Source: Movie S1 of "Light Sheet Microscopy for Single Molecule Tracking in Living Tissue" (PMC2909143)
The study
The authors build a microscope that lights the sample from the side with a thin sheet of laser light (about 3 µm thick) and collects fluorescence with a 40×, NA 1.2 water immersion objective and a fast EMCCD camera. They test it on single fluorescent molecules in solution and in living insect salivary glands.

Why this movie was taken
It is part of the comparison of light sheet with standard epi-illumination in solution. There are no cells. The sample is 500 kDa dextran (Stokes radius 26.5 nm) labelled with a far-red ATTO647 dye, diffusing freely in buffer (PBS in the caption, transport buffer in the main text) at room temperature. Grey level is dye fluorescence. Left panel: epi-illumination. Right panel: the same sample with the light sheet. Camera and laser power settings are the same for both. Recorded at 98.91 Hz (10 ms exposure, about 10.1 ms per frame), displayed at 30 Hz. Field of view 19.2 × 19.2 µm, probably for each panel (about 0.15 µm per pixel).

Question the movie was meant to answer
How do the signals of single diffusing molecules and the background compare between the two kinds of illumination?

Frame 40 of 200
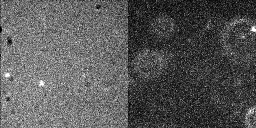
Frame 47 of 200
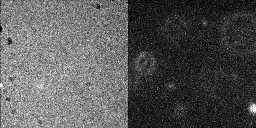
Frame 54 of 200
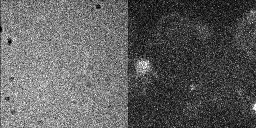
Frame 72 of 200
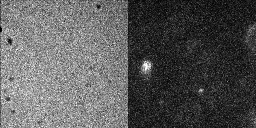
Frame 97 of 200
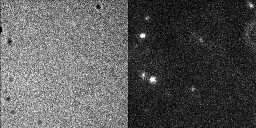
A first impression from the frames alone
One coil lingers in all three dimensions although its short steps are near normal. The frames show a bright emitter staying within roughly 3 by 4 µm sideways for 1.6 s and returning to almost the same place at frames 72, 141 and 200. From frame 72 its image rarely exceeds about 3.7 µm. For a 1.2 NA water lens, simple ray geometry puts that within very roughly 1 to 2 µm of focus. Short steps give about 5 µm²/s. At that rate, free diffusion would typically spread about 5 µm sideways over frames 72 to 200. Survival in a 2 µm deep slab for 1.3 s would be extremely unlikely, and in a 4 µm slab still only about one in a hundred. Normal short steps with restricted long-term spread would suggest weak confinement, a restoring influence or a replaced emitter rather than only a larger particle. I cannot name a plausible force: optical trapping of a dilute polymer coil by a weak sheet should be negligible. Selection of the longest-lived track, and of this clip, is the main ordinary explanation.

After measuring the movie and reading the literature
Bright lingering dextran: probably a slow, selected random walk
One bright dextran spot, out of about twenty tracked in the clip, stays near the same place for over a second; it is slower than most of the others, and ordinary diffusion has not been ruled out as the reason.

A dextran coil in buffer should wander off and leave the light sheet. The first reader saw one that seemed to stay. The decisive tests (depth calibration, several laser powers, a repeat) cannot be run from this file, and brightness cannot confirm identity because each frame is rescaled. What follows is about one emitter in one movie.

It does stay sideways: within 3.8 x 3.9 µm over frames 72-200, back near one point at frames 72, 141 and 200. After frame 66 its blur is mostly that of an object within about 1.4 µm of focus, on an uncalibrated optical model.

Its steps are not normal. Corrected for blur and localisation error its D is 5.1 µm²/s, while 20 other tracks in the panel give 9.6 (95% interval 7.6-12.3) and the paper gives 8.2. A free walk at 8.2 would read this low in 0.05% of simulations. Brighter tracks tend to be slower (rho -0.52, 23 tracks; -0.46 without the coil), although one of the two other brightest is not slow, and blur dims fast spots. A larger coil or small cluster is therefore an inference, not a finding.

The start at frame 40 also matters. From frame 1 an emitter at the same place swells into a ring 6-7 µm wide and shrinks back by frame 45. If it is one particle, it went some 2-3 µm out of focus and returned. The middle was followed by eye only.

Is it confined? Apparent D falls from 4.2 to 1.3 at long lags, but restoring-force tests give p 0.11-0.48 in the reader's windows and 0.048-0.14 from frame 44, before allowing for selection. A pull of 6 per second would be found only 47% of the time.

Could selection explain it? Long survival alone, yes if bright spots are seen to ±2-3 µm: 16-65% of simulated clips with six emitters. Survival with the small lateral range is rarer: 2-10% at ±2 µm, 6-25% at ±2.5 µm, and below 1% at ±1.5 µm for D 4.3-5. This is the strongest evidence against a plain random walk, and it depends on an uncalibrated depth and on limits set after seeing the track.

A swap remains possible at the overlaps of frames 84-95, 99-103 and 111-124.

The paper's text and Figures 1-3 do not show this track. Long-track selection of slow emitters is established. A slow, selected free walk is the best reading; confinement is unproven, not excluded.

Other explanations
1. Two or more emitters joined by the tracker (about 0.15). For: overlaps listed above; brightness unusable; the automatic linker also breaks the coil into 3 segments (frames 1-14, 45-89, 87-199). Against: one dominant bright spot across each crossing by eye; frames 133-200 have no close overlap, but alone they show no significant confinement.
2. Weak confinement or restoring influence (about 0.08). For: falling MSD; low joint probability at the strict depth. Against: tests not significant in the reader's window; the earlier ring excursion if it is the same emitter; no mechanism. Power at 3, 6 and 12 per second is 18, 47 and 89%, so a weak pull is not excluded.
3. Localisation noise inflating the short steps: rejected; the corrected D is above raw lag 1.
4. Optical trapping: very unlikely (inference; no power data).
5. Nearby wall: cannot be tested. Figure 1 draws the sheet in the liquid above the coverslip but gives no height.

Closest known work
PMC9451534 (opened passages) is nearest: slow particles give a few long trajectories, fast ones many short ones, and selecting long tracks biases towards slow emitters that stay in focus. Same effect, in cells with sub-micron depth; here it is dextran in buffer. Nothing general is left as new, only this instance.
PMC2909143 (opened): same movie; ensemble D only.
PMC4334513 (opened passages): MSDs from single tracks carry significant error and bias.
PMC4333372 (opened passages): limited axial range restricts track duration; authors checked that 2D confinement was not axial motion.
PMC13056362 (abstract only): stochastic motion hampers classifying non-Brownian tracks.

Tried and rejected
Centroid tracking was replaced by PSF matching. The ring fit lost lock at frames 23-31; frames before 44 are not used in D or MSD. In a check the upper-left ring and right-middle tracks failed or switched targets and are not used; the upper-right ring D (3.4) is unreliable because the ring runs into the panel edge. The pooled 7.8 in a check included the coil and is replaced by 9.6 from a check. That value includes short tracks and some probable linking errors (single tracks 1.6 to 23), so it is above the published 8.2; the coil is slow against both. Three epi-panel tracks give 3.5-5.4, but only the brightest spots are visible there. The S2 dextran panel gives about 20 at 483 Hz rather than 8.2, unexplained, and is not used as a reference.

